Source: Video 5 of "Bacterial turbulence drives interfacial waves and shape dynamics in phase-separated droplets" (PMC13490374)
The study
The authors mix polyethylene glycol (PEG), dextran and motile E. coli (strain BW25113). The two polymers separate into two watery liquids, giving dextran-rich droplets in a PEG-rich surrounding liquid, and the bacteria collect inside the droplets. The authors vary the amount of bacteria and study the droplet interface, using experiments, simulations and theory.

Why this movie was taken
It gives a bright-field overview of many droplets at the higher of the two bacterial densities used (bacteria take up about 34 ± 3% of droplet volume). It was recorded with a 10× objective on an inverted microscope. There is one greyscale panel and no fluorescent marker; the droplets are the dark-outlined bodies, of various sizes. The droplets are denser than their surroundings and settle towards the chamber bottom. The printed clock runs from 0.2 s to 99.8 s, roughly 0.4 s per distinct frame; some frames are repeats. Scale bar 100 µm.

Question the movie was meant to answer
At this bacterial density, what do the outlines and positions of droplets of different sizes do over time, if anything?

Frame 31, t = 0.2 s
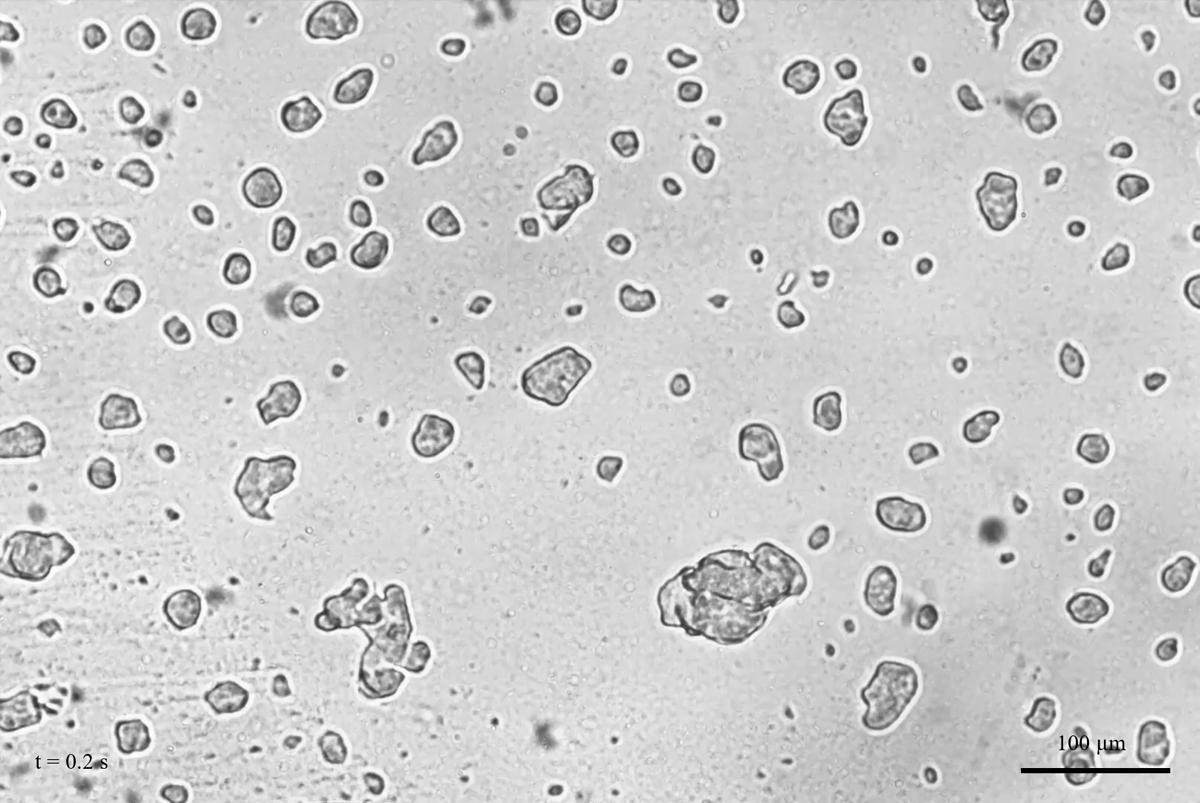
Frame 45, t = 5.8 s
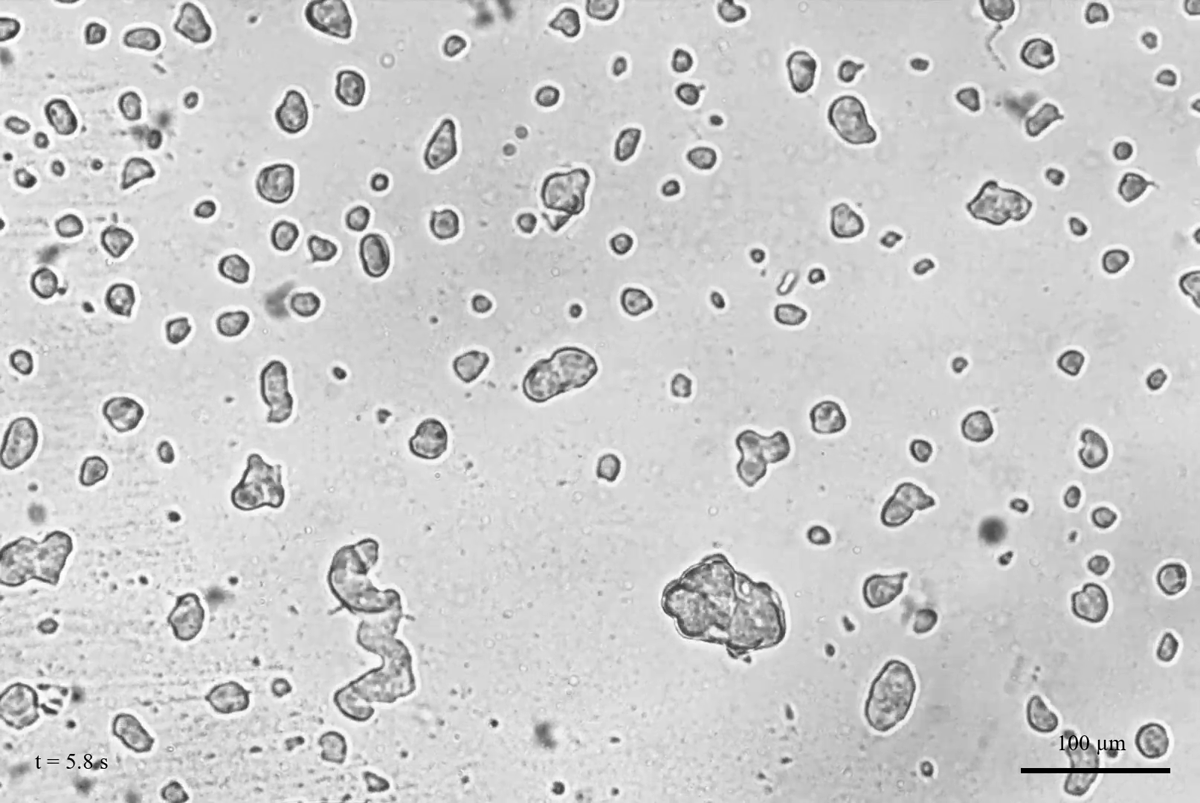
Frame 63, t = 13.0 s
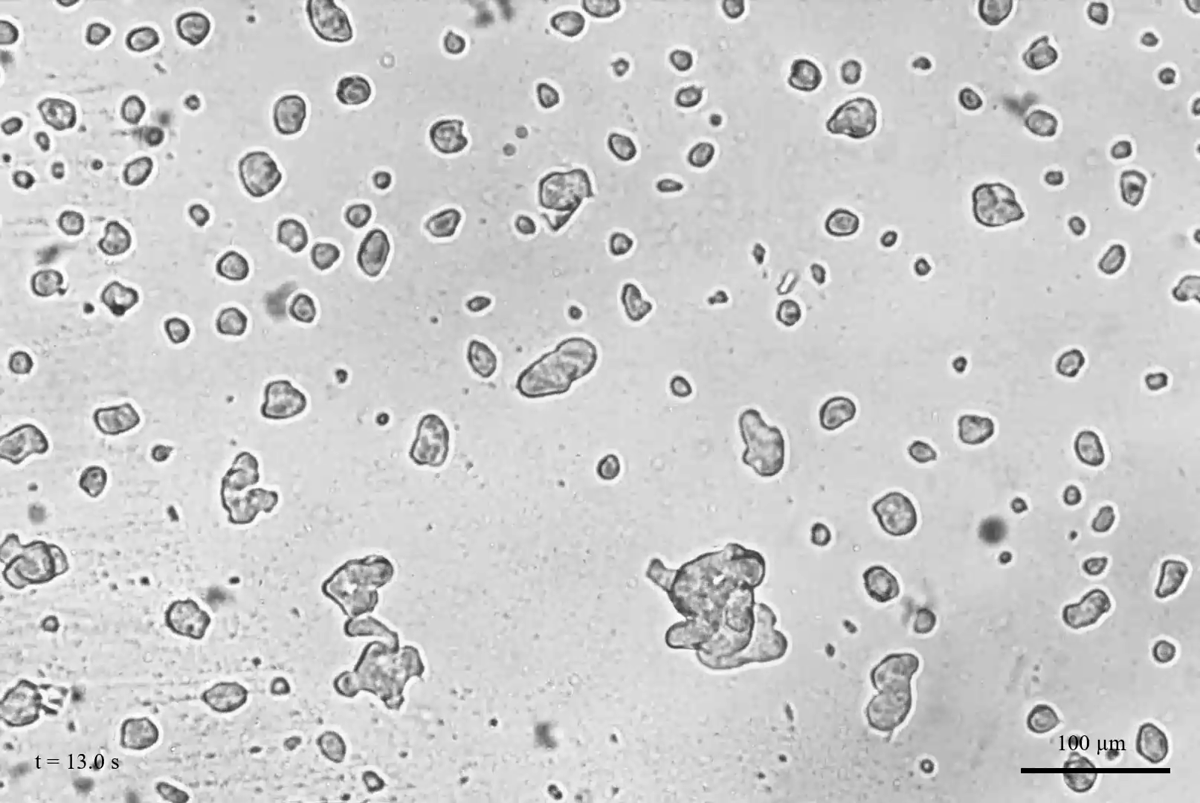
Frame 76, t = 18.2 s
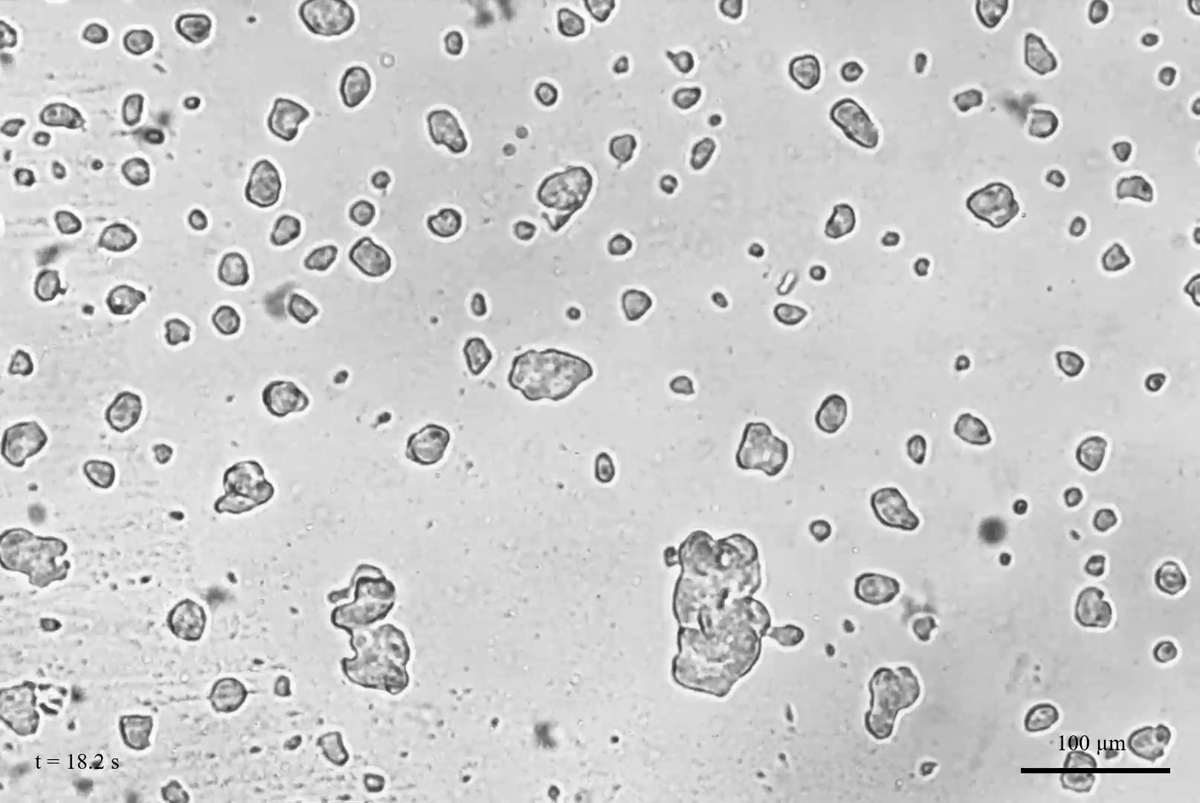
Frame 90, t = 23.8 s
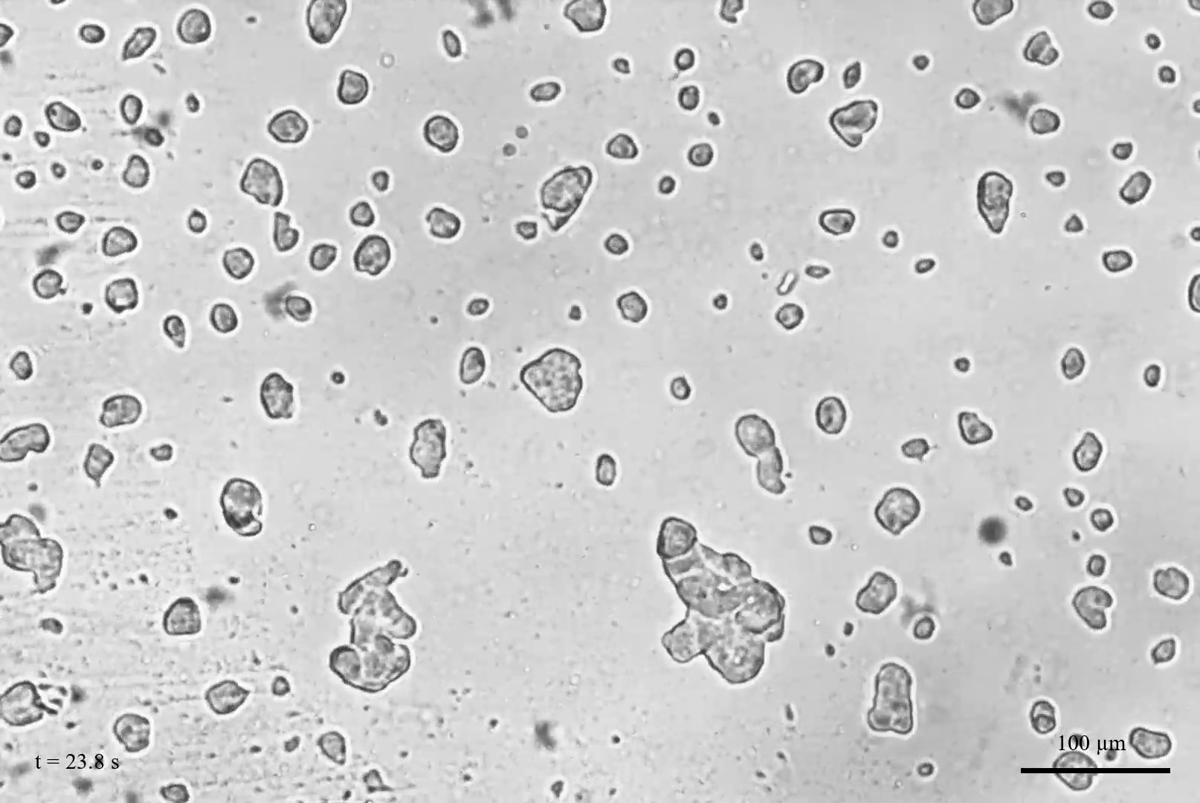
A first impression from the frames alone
Individual droplets seem to stretch again and again along their own preferred axis, longer than their shape memory. Seen in the sampled frames: the central droplet is elongated along the same diagonal at about 6-14 s, 40 s and 88-100 s, though it takes other axes at about 17 s, 63 s and 85 s. The mid-sized droplet above the largest assembly lengthens along the opposite diagonal at about 11, 23, 34, 40 and 80 s. The neighbouring body is upright in most frames before 35 s and after 57 s. The notes put elongation memory at about 1.5 s for large droplets, so a recurring axis would be a second, slower memory of direction. Inference: it could come from contact points on the floor, a lasting alignment of the crowded cells, or cells stuck at opposite poles. Axes that differ between droplets argue against one chamber flow. A few sampled frames per droplet could still agree by chance.

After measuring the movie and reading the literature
Some bacteria-filled droplets keep stretching along one axis
In one movie of droplets churned from inside by swimming bacteria, 5 of the 11 larger debris-free droplets lengthened again and again along their own direction for 100 seconds, although each stretch lasted only seconds; the cause is untested, and partial holding by the chamber floor is the best guess.

First, what was not tested: the cause. Floor contact is not visible in this bright-field movie, and no non-stick floor or suspended control exists. Nor does the effect repeat elsewhere: the single high-density droplets of Movies 6 and 7 show no axis (0 of 2).

These droplets are soft bags of liquid stirred from inside by swimming bacteria. If stirring alone set their shape, each new stretch should point anywhere once the last is forgotten. The first reader suspected that some droplets reuse an axis. In this movie some do.

I outlined and followed every droplet through 250 distinct frames. The three named droplets have net axes of 33°, 117° and 101°, each agreeing within 13° between halves of the movie. Rotating independent 10-s blocks at random gives p = 0.003 for the central droplet and below 0.0001 for the other two; with 20-s blocks 0.026, 0.003 and 0.005. Stretches decay in about 2-7 s, while orientation in the mid-sized droplet and the neighbour is still correlated at 20-50 s. The central droplet is the weakest case.

Of 11 debris-free droplets of R about 14 µm or more, five are biased (four after correction, 10-s blocks) and six are not, including the largest assembly. Droplets of 800-1200 px show no agreement between halves, although one of 22 at 600-1200 px passes correction. The debris filter removed 34 of 70 droplets, so the counts depend on it. The five axes differ and do not change with segmentation threshold, which argues against one flow or an imaging fault.

The floor is my best guess, at about one in two. Among the larger droplets, stronger axes go with less travel for size and with more fixed occupancy; objects visibly caught on debris show the extreme version. Against it, absolute displacement shows no significant link (rho -0.33, p = 0.38), smaller droplets show none, two biased droplets move as far as unbiased ones, and none is glued. I found neither one fixed pole nor clear paired feet. In Movie 9.2 and Supplementary Fig. 13 contacts rearrange within seconds.

The paper, the only one I opened, reports strong elongation, pinned passive droplets, and active ones that detach and move. In the parts I read or viewed it does not track stretching direction; some supplementary figures remain unviewed. My searches found no recurring axis in such droplets. What remains as new is small: residual directional memory in five droplets of one movie, possibly left by contact.

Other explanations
Slow internal memory (lasting cell alignment, stuck cells at opposite poles, persistent jets). About 0.2. For: axes differ, bias is clearest in larger droplets, and the paper shows jets and protrusions reinforcing each other. Against: the droplets in Movies 6 and 7 show no axis (0 of 2). Cell alignment is not visible in bright field; untested.

Chance or ordinary slow shape relaxation. About 0.15 overall, higher for the central droplet. For: with 20-s blocks most p-values are only 0.003-0.026. Against: split-half agreement and 10-s block tests.

Debris, floor dirt or segmentation artefact. About 0.1. Against: no always-dark debris detected in the five, and axes stable to threshold. It does explain k26, k69, k42 and k62, which were excluded. Invisible floor dirt would be a form of the favoured explanation.

One chamber flow, tilt or imaging anisotropy. About 0.05. Against: axes at 33, 67, 99, 101 and 117°; mean over 800-1200 px droplets 0.009. For: three of the five lie within 18°, and the larger class has a small common mean (0.083 at 95°).

Neighbour contact: unlikely; gaps are 18-33 µm and axes do not generally point at the nearest neighbour.

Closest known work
The only paper opened is the source, PMC13490374 (partly read): same droplets; elongation over time, pinned passive droplets, high-density droplets that detach and move. What is left as new is only the recurring direction, seen in 5 of 11 larger droplets of one movie.

Abstracts only, not opened:
- PMC9407364: E. coli in lipid vesicles extrude membrane tubes; membrane-bound, no recurring axis mentioned.
- PMC5039690: simulated 2D vesicles filled with active particles; shape and displacement fluctuations, no floor or axis memory mentioned.
- PMC11066042: passive droplet in an active bath; activity outside.
- PMC9802364: surface asymmetry and one-sided pinning give directional bias in vibrated droplets; same general idea as the favoured explanation, but external driving and engineered floors.

Kokot et al. 2022 (Quincke-roller droplets), named in the peer-review file as possibly affected by pinning, was not opened.

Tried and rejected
- One fixed pole: centroid shift along the axis does not correlate with elongation in the five biased droplets (p 0.20-0.66).
- Two fixed feet: central, mid and k85 show one core; k120 has one elongated, ragged core; the neighbour's core is too small and broken up to judge.
- A property of all droplets: rejected; no split-half agreement at 800-1200 px with adequate power for moderate bias, though one droplet of 22 at 600-1200 px passes correction.
- The simple p-values of a check treat correlation time optimistically; replaced by block rotation.
- Mobility and occupancy were tested over several groupings and measures; only some are significant, so the pinning link is post hoc.
- Time steps for Movies 2 and 7 are approximate and repeated frames may remain; those p-values are indicative only.

